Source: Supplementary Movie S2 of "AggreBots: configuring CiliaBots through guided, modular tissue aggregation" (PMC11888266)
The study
The authors build small ciliated tissues from human airway basal stem cells. Spheroids (CiliaBot building blocks, CBBs) are merged before cilia emerge, then matured into AggreBots with motile cilia on the outside. They test how shape and active cilia coverage affect motility.

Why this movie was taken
It is an example from the 2D locomotion test, for a CBB2 AggreBot (two merged CBBs, a rod-shaped design). The cells appear to be all non-diseased; the caption does not say so. Mature CiliaBots (21–28 days) are placed singly in flat-bottom 96-well plates, free to move, and filmed by transmitted light at 5 frames per second; the supplement says playback is 30X speed. There is no fluorescent marker. Left: the recording. Right: apparently the same recording with the "path-and-extent" overlay (called "spine-and-vertebrae" in the supplement): a line traces the centroid, and green segments mark the major axis, drawn every 30 s. No clock or scale bar is visible in the frames supplied.

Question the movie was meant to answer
How, if at all, do the position and orientation of a CBB2 AggreBot change over time on a flat surface?

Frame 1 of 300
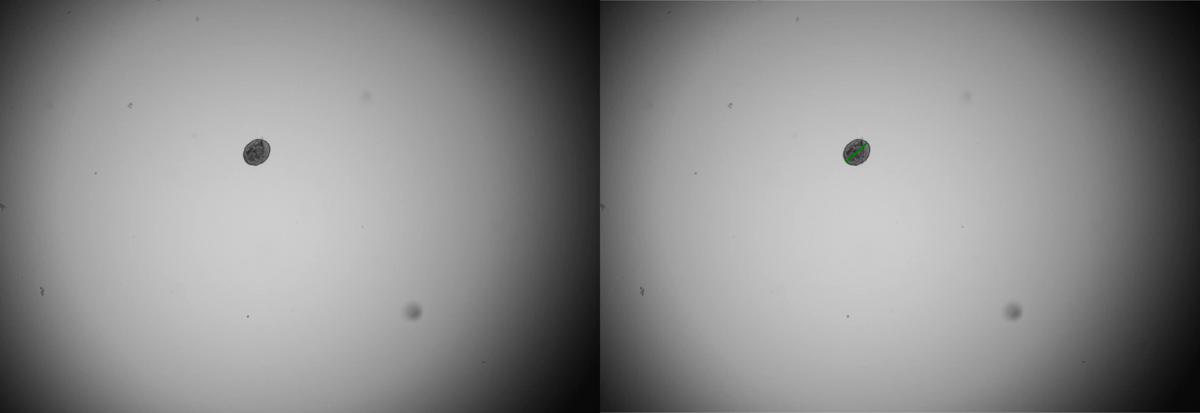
This AggreBot is a living ball of human airway epithelium, made by fusing two basal-cell spheroids before their cilia emerged. As airway basal cells mature, they give rise to multiciliated cells, along with secretory cells. Here the apical, ciliated faces should point outward into the medium. In airway cells generally, dynein motors slide the microtubule doublets of each axoneme, and cilia beat around ten times per second. Viscosity dominates at this scale, so the tissue moves only while cilia push. Its path depends on how their thrusts add up: a net force moves it along, off-centre or opposing thrusts turn it, and balanced thrusts cancel. The test is what mixture of travel and turning a two-unit body produces on a flat floor.

At the start, the tissue is compact and intact, with a smooth, continuous margin around a dense, mottled interior. It is only slightly longer than wide and shows no seam or waist, so the two spheroids have probably remodelled into one body, though a tilted view could also shorten a rod. A small tag at the margin may be mucus or shed cells. Individual cilia are not resolved, and one frame cannot show whether they beat, so motion must be judged from later displacement and rotation.

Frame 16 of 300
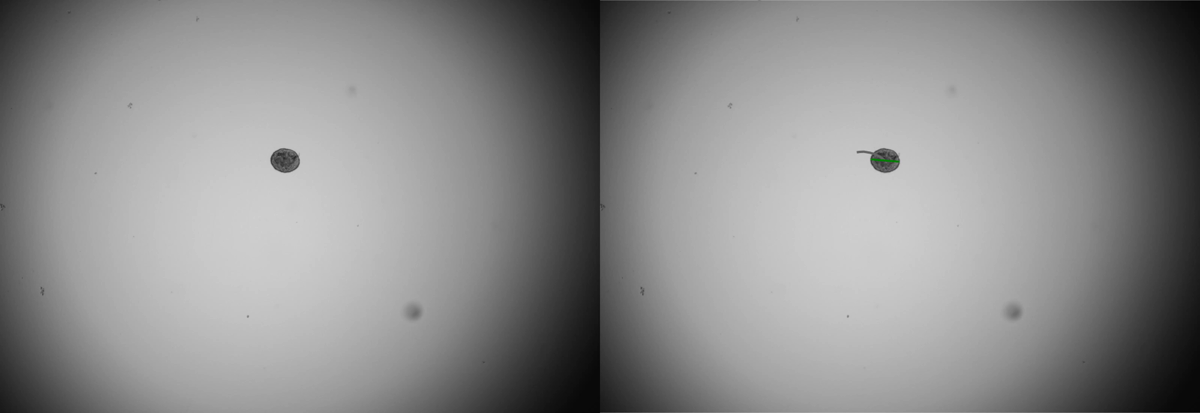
The AggreBot is swimming and turning at once, so its cilia are beating and their thrusts do not cancel. It travels about one body length at a fairly even pace while rotating clockwise by roughly 45 degrees. The marginal tag swings round with the long axis and the outline hardly changes, so the tissue turns as a rigid body, mostly in the plane of the floor. Its path bends the same way as the body turns, as expected if the net push stays roughly fixed to the tissue and acts off-centre. Uneven ciliary coverage or beat direction between the sides could produce this, though neither is resolved here.

Debris on the floor stays put, which rules out stage drift. One out-of-focus particle moves the opposite way, which argues against a uniform current carrying everything along. That particle may be riding flow stirred by the cilia or a separate circulation in the well.

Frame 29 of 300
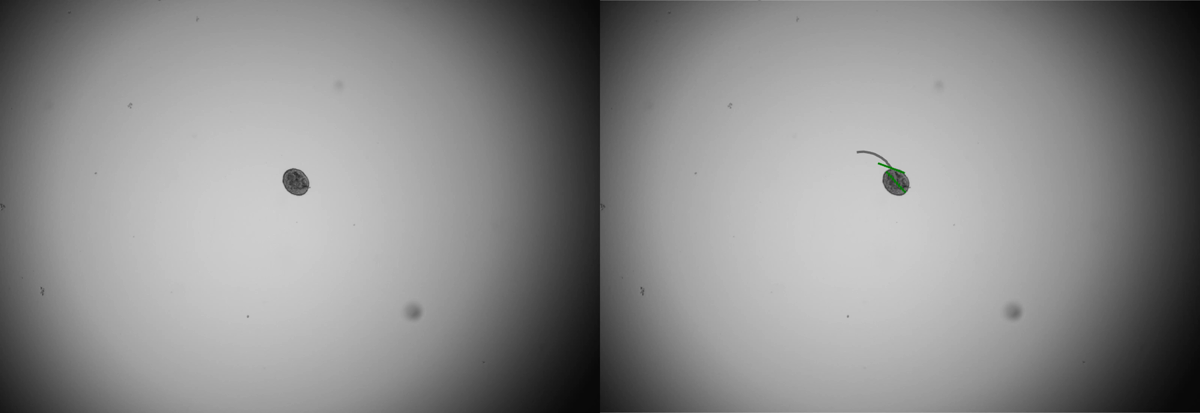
The cilia are still delivering nearly constant thrust and torque. The AggreBot covers a bit under one body length at much the same pace as before and turns clockwise by about another 45 degrees, without pausing or reversing. The long axis and marginal tag rotate together and the outline holds, again indicating rigid turning. Repeating this arc supports an off-centre push built into the tissue, probably an uneven arrangement of active cilia, rather than a brief disturbance.

The tissue travels obliquely to its long axis, with its heading offset toward the inside of the turn. Net thrust therefore seems not to line up with the axis, and so rounded a body would have only weakly direction-dependent drag to steer it. At this turning rate, the path would close into a loop about two body lengths across.

The out-of-focus particle keeps its roughly opposite drift as the tissue turns, weakly favouring separate well circulation over flow from these cilia.

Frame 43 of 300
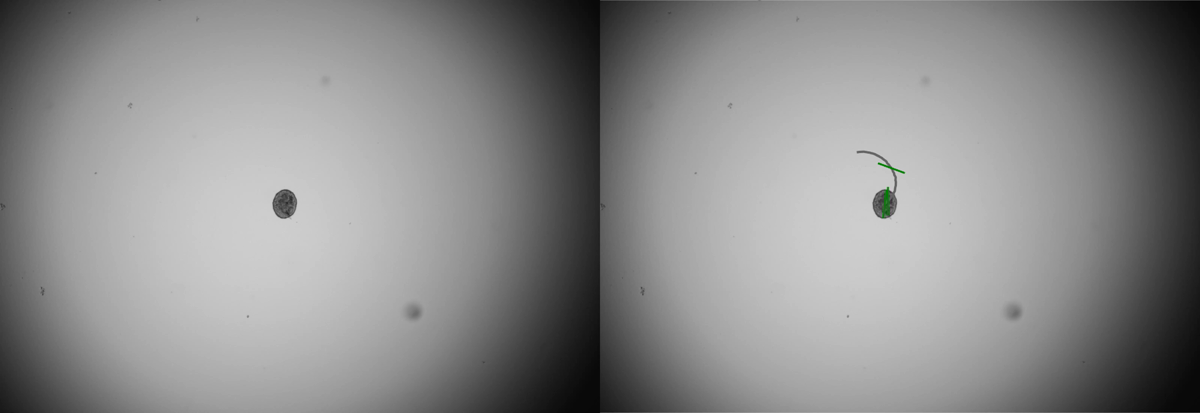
The AggreBot's cilia keep holding it on the same arc. It travels a little under one body length without pausing and rotates clockwise by about another 45 degrees, as the marginal tag and long axis both show. Its heading swings with the body, staying roughly 40–45 degrees off the axis. This is what a push fixed in the tissue predicts, and it strengthens the case for a stable asymmetry in ciliary coverage or beat direction.

The tissue has now turned through roughly 135 degrees in all, still consistent with a loop about two body lengths across. If the two drawn axis marks are 30 s apart, a full turn would take about 2.7 minutes.

The pace dips slightly, by about 8% from the previous arc, while the turning does not slow. That could mean a small change in ciliary thrust or a weak external push that now opposes the tissue. The out-of-focus particle keeps its own drift, mostly across the AggreBot's path during this arc, at about 60% of the tissue's speed. The tissue's pace changes far less than that between headings, so flow at the particle's depth contributes little to its travel.

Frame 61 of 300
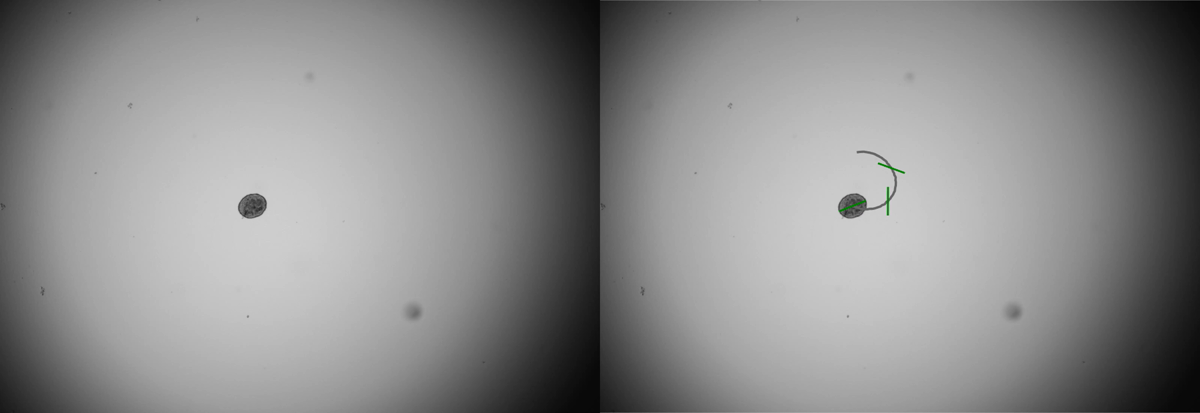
The AggreBot's cilia have now carried it through a half-circle, so it circles where it is instead of crossing the well. It travels slightly more than one body length over this longer interval while turning clockwise by about 65 degrees, close to its earlier rates of travel and turning. The marginal tag and dark interior features rotate with the long axis, so the epithelium still turns as one rigid body.

Its heading is now nearly opposite to the starting one, yet still about 45 degrees off the axis, and the half-loop spans about two body lengths, as predicted. A persistent off-centre push from unevenly arranged active cilia remains the likeliest cause.

The reversed heading also serves as a control. The out-of-focus particle drifts roughly with the tissue now, having drifted against it at first, but the tissue is no clearly faster. Carriage by that flow therefore contributes little, and self-propulsion by cilia explains the motion better.

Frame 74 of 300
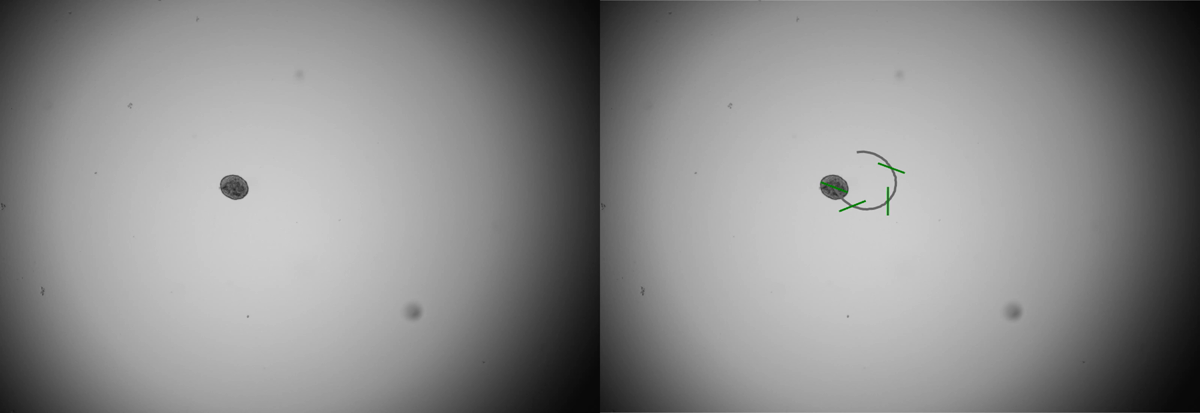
The AggreBot's cilia keep up the same push and twist, so the tissue has now rounded the far side of its loop and turned back toward where it began. It covers about 0.9 body length without pausing and rotates clockwise by about 45 degrees. Its heading swings equally and stays roughly 45 degrees off the long axis, toward the inside of the turn.

The axis marks give a cleaner test of steadiness: the long axis turns just under 70 degrees between each successive pair. At 30 s per mark, that fits the earlier estimate of 2.7 minutes per turn. Torque has therefore varied little through two-thirds of a revolution. In mouse airway cells, the orientation of the basal bodies sets the direction of ciliary beating (PMC10933483), so a lasting bias of this kind is plausible here, though coverage and orientation cannot be told apart.

The pace has risen by about 15% since the opposite flank of the loop, without faster turning. The tissue is moving obliquely with the out-of-focus particle's drift, but it was no faster when more nearly aligned with it, so the particle's flow does not explain the gain. A small rise in ciliary thrust or a separate weak push could.

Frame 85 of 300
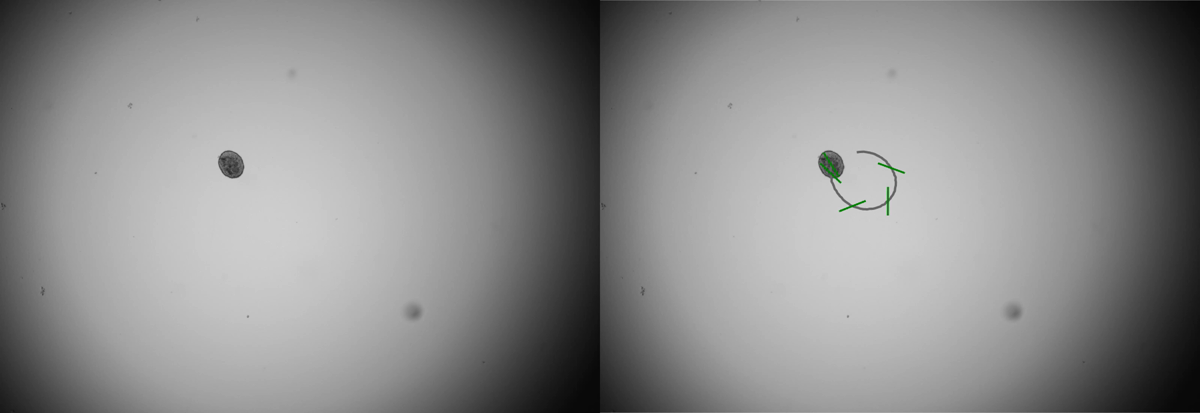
The AggreBot's cilia are now bringing it back toward its starting place, with the turning almost steady but the travel somewhat faster. The tissue covers about 0.8 body length in this shorter interval and turns clockwise by about 35 degrees. Its pace is some 20% above that on the opposite flank, where it moved the other way. The marginal tag and long axis turn together. The heading swings to nearly opposite its direction about a half-turn ago and stays about 43 degrees off the axis, so the push remains fixed in the tissue.

The loop may not close exactly. The two points where the AggreBot travels in opposite directions on either side of the loop are offset by about half a body length, so it will probably pass just outside its starting point. The faster pace on this side fits that offset. Either the cilia are pushing harder now, or a weak push fixed in the well, such as flow near the floor or a slope, is adding to their thrust here after opposing it on the other flank. One partial turn cannot separate these.

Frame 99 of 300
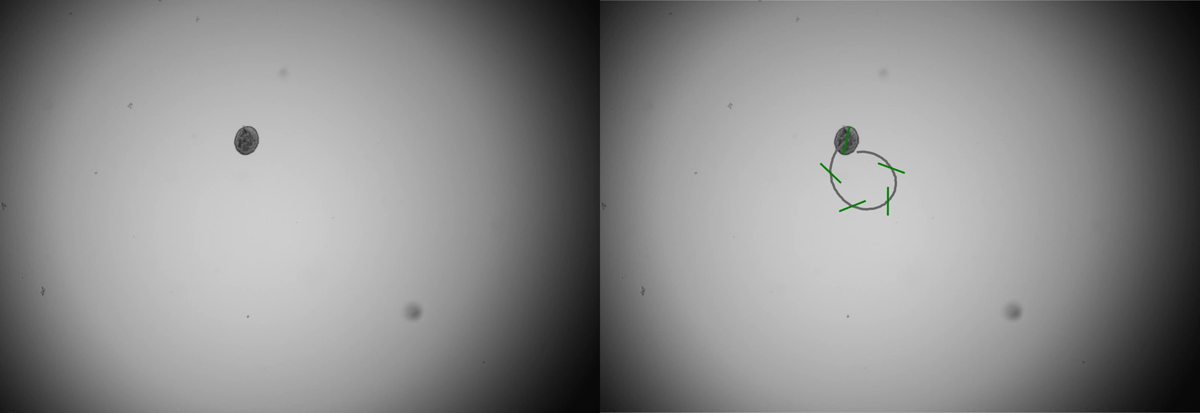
The AggreBot's cilia have nearly completed its first circuit, but the loop does not close. The tissue travels about one body length and turns clockwise by nearly 50 degrees. It passes outside its starting point by just over half a body length, as anticipated. Its axis remains short of a full revolution, having turned about 325 degrees. The marginal tag and interior features still rotate together, and the heading stays about 40 degrees off the axis, toward the inside of the turn.

The newest axis mark follows the last by a little under 70 degrees again, so turning has stayed regular. The travel has not: the pace remains 10–20% above that of the first half-loop, so each degree of turn carries the tissue further and the path opens outward. A rise in ciliary thrust without more torque could do this, as could a weak external push in this direction.

The out-of-focus particle has slowed to about 60% of its peak speed and its course is bending slightly. It now drifts partly against the tissue's fast leg, so flow at its depth is not the external push.

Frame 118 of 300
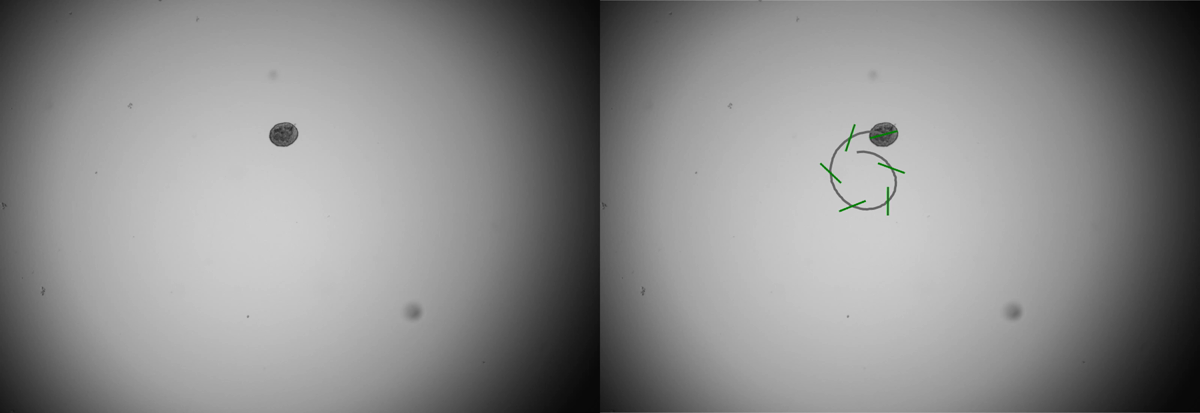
The AggreBot's cilia have taken it past one full rotation and into a second lap, so the bias in their push has outlasted a whole circuit. The tissue travels about one and a quarter body lengths without pausing and turns clockwise by 60–65 degrees. The marginal tag and long axis turn together, and the heading stays some 35–40 degrees off the axis, toward the inside of the turn.

The second lap does not retrace the first: facing roughly as it did early on, the tissue now lies more than half a body length outside its old path. A slightly wider turn, from a small rise in thrust relative to torque, would probably do this; so would a slow shift of the circle's centre. The out-of-focus particle drifts largely against the tissue and not in the direction of the offset, so the flow at its depth is an unlikely cause, although flow near the floor could differ.

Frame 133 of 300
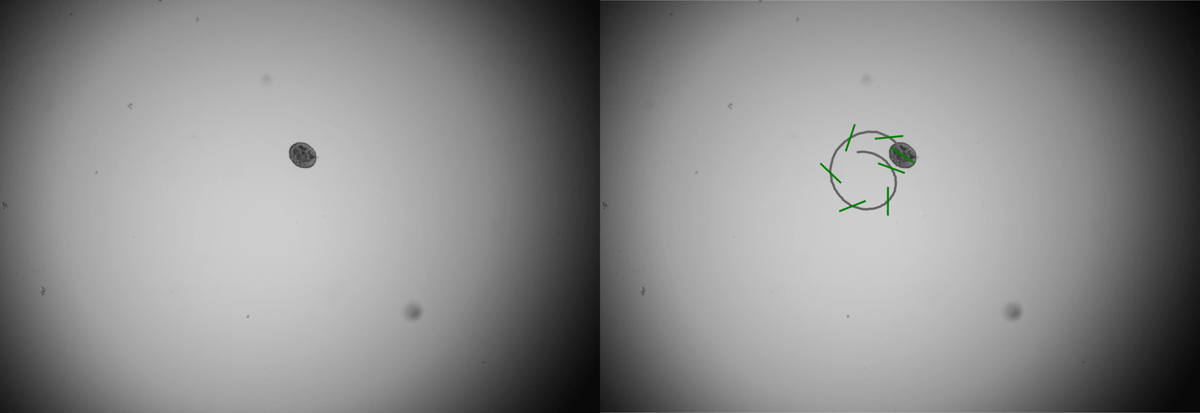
The AggreBot's cilia keep the same push and twist, carrying it about one body length without pausing and turning it clockwise by about 50 degrees. The marginal tag and dark interior features rotate together, and the heading stays oblique to the long axis. The newest axis mark again lies a little under 70 degrees beyond the last, so turning is still regular in the second lap.

This arc runs roughly alongside the first lap. Compared with its position at the same orientation one turn earlier, the tissue is displaced by about 0.7 body length. The displacement has neither clearly grown nor swung round with the tissue, as a larger loop around the same centre would require. That favours a shifted circle over my earlier suggestion of a steadily wider turn. A change in ciliary thrust, torque or floor drag during the first lap could have moved it, or a weak steady push.

Flow is hard to blame directly. A tiny particle as sharply focused as the tissue, and so probably near its level, has been creeping at about 15% of the tissue's pace, but roughly at right angles to the shift. Flow near the tissue itself, or a slight slope, remains possible.

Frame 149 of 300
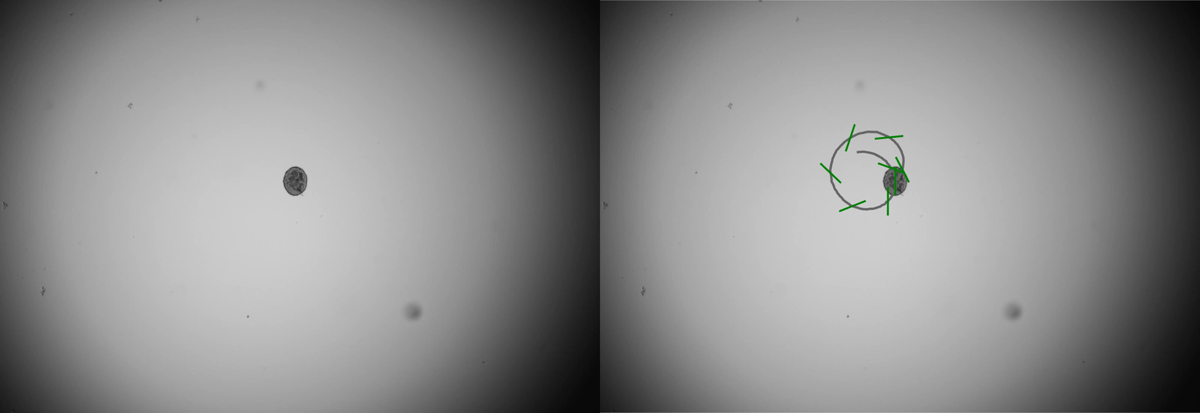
The AggreBot's cilia keep up the same push and twist, moving it a little under one body length and turning it clockwise by roughly 55 degrees. The marginal tag and interior features rotate together, and the heading stays about 40 degrees off the long axis. The newest axis mark follows the last by nearly 70 degrees, so torque has held steady into the second lap.

The second path now meets the first. The tissue reaches the same spot, but with its axis turned some 40 degrees further, so it is crossing inward. Two similar circles with displaced centres should cross like this, whereas a wider loop around the original centre would stay outside. The crossing strengthens the shifted-circle reading. Probably the ciliary asymmetry is preserved while the centre of circling moves.

The tissue also slows here, by about 15% from its fastest pace late in the first lap, just as it did on this flank one turn ago. Slowing that returns at the same heading points to a weak push fixed in the well more than to random changes in ciliary drive. The out-of-focus particle is not a marker of that push, since the tissue now moves roughly along its drift and is slower, not faster.

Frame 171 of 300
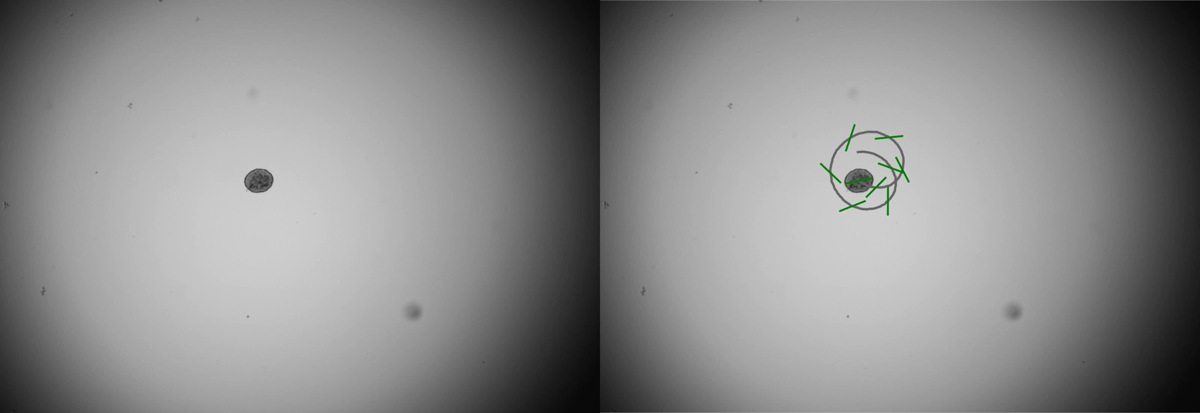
The AggreBot's cilia keep the same bias, and it now cuts inside its first loop. It travels about 1.3 body lengths without pausing and turns clockwise by roughly 80 degrees, slightly faster per unit time than in the first lap, with its heading nearly 50 degrees off the axis. The newest completed axis mark follows the last by 70 degrees or slightly more.

The far side of this lap lies about 0.8 body length from its first-lap counterpart. The near side had shifted by a similar amount in the same direction, so the whole circle has moved, shrinking only slightly.

A constant push fixed to the tissue would only retrace a circle. A single lapse in ciliary drive could shift it once; steady drift would need something fixed in the well, perhaps weak flow near the floor or a slight slope. The pace favours drift: in both laps the tissue is slowest when travelling against the direction of the shift, and in the first it was fastest when travelling with it, a difference of up to 20%. A push of about a tenth of the swimming speed would be enough. Continued displacement next lap would confirm it.

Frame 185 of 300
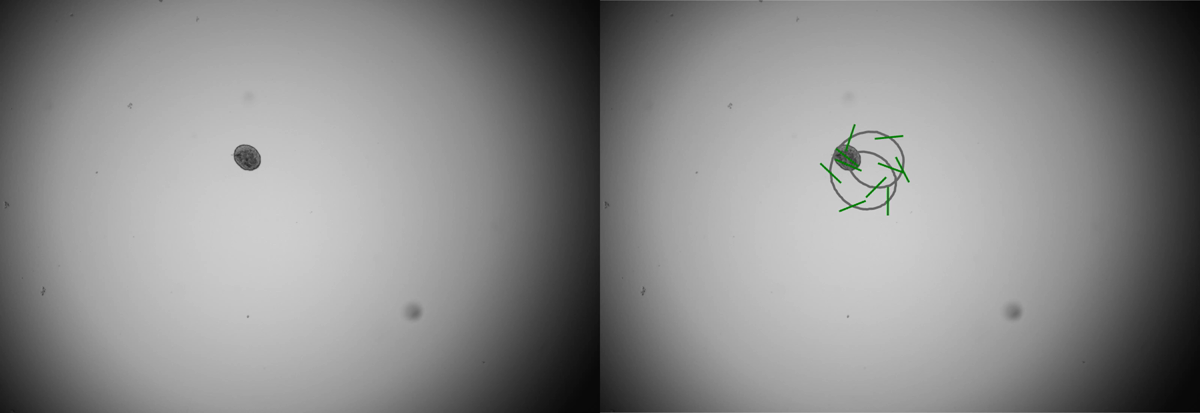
The AggreBot's cilia keep the same push and twist, carrying it past the far side of its second lap and back toward the side where it began. It travels about 0.9 body length and turns clockwise by roughly 50 degrees. The marginal tag turns with the long axis, and the heading stays nearly 50 degrees off it, toward the inside of the turn.

This flank lies about 0.7 body length inside the first-lap flank, in broadly the same direction as the near-side and far-side offsets. Three parts of the loop now agree, supporting a displaced circle of similar, perhaps slightly smaller, size. The ciliary imbalance is therefore probably preserved while something moves the centre.

The pace picks up again as the tissue turns toward the direction of the shift, as it did at this stage of the first lap, which again suits a steady push from outside the tissue. The positions alone span only one lap, so they cannot exclude a single jump. The near side is next: a single jump predicts rejoining the second-lap path there, and continuing drift predicts passing outside it.

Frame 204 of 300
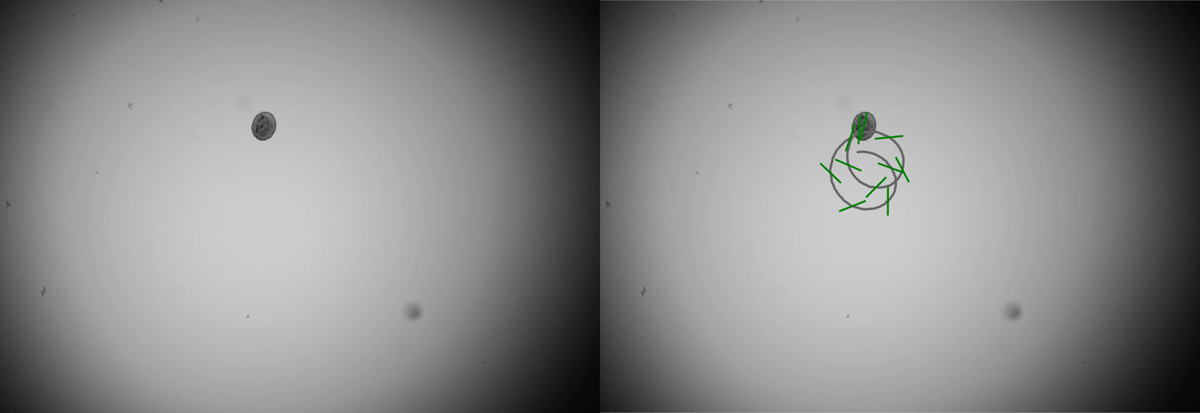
The AggreBot's cilia carry it past its second-lap path, so the circle has moved again and did not settle after one jump. The tissue travels about 1.25 body lengths without pausing and turns clockwise by roughly 65 degrees. The marginal tag turns with the long axis, and the heading stays about 40 degrees off it, so push and twist look unchanged.

It has crossed the second-lap path and lies roughly a quarter body length outside, still heading outward. This favours continuing drift of the centre over my earlier single lapse in ciliary drive, though a second small lapse could mimic it. The cause is probably outside the tissue, such as weak flow near the floor or a slight slope, since a fixed push alone would retrace its circle.

The out-of-focus particle keeps its slow drift, now against the tissue, even within about one body length of it. Flow from these cilia is therefore probably weak at the particle's depth.

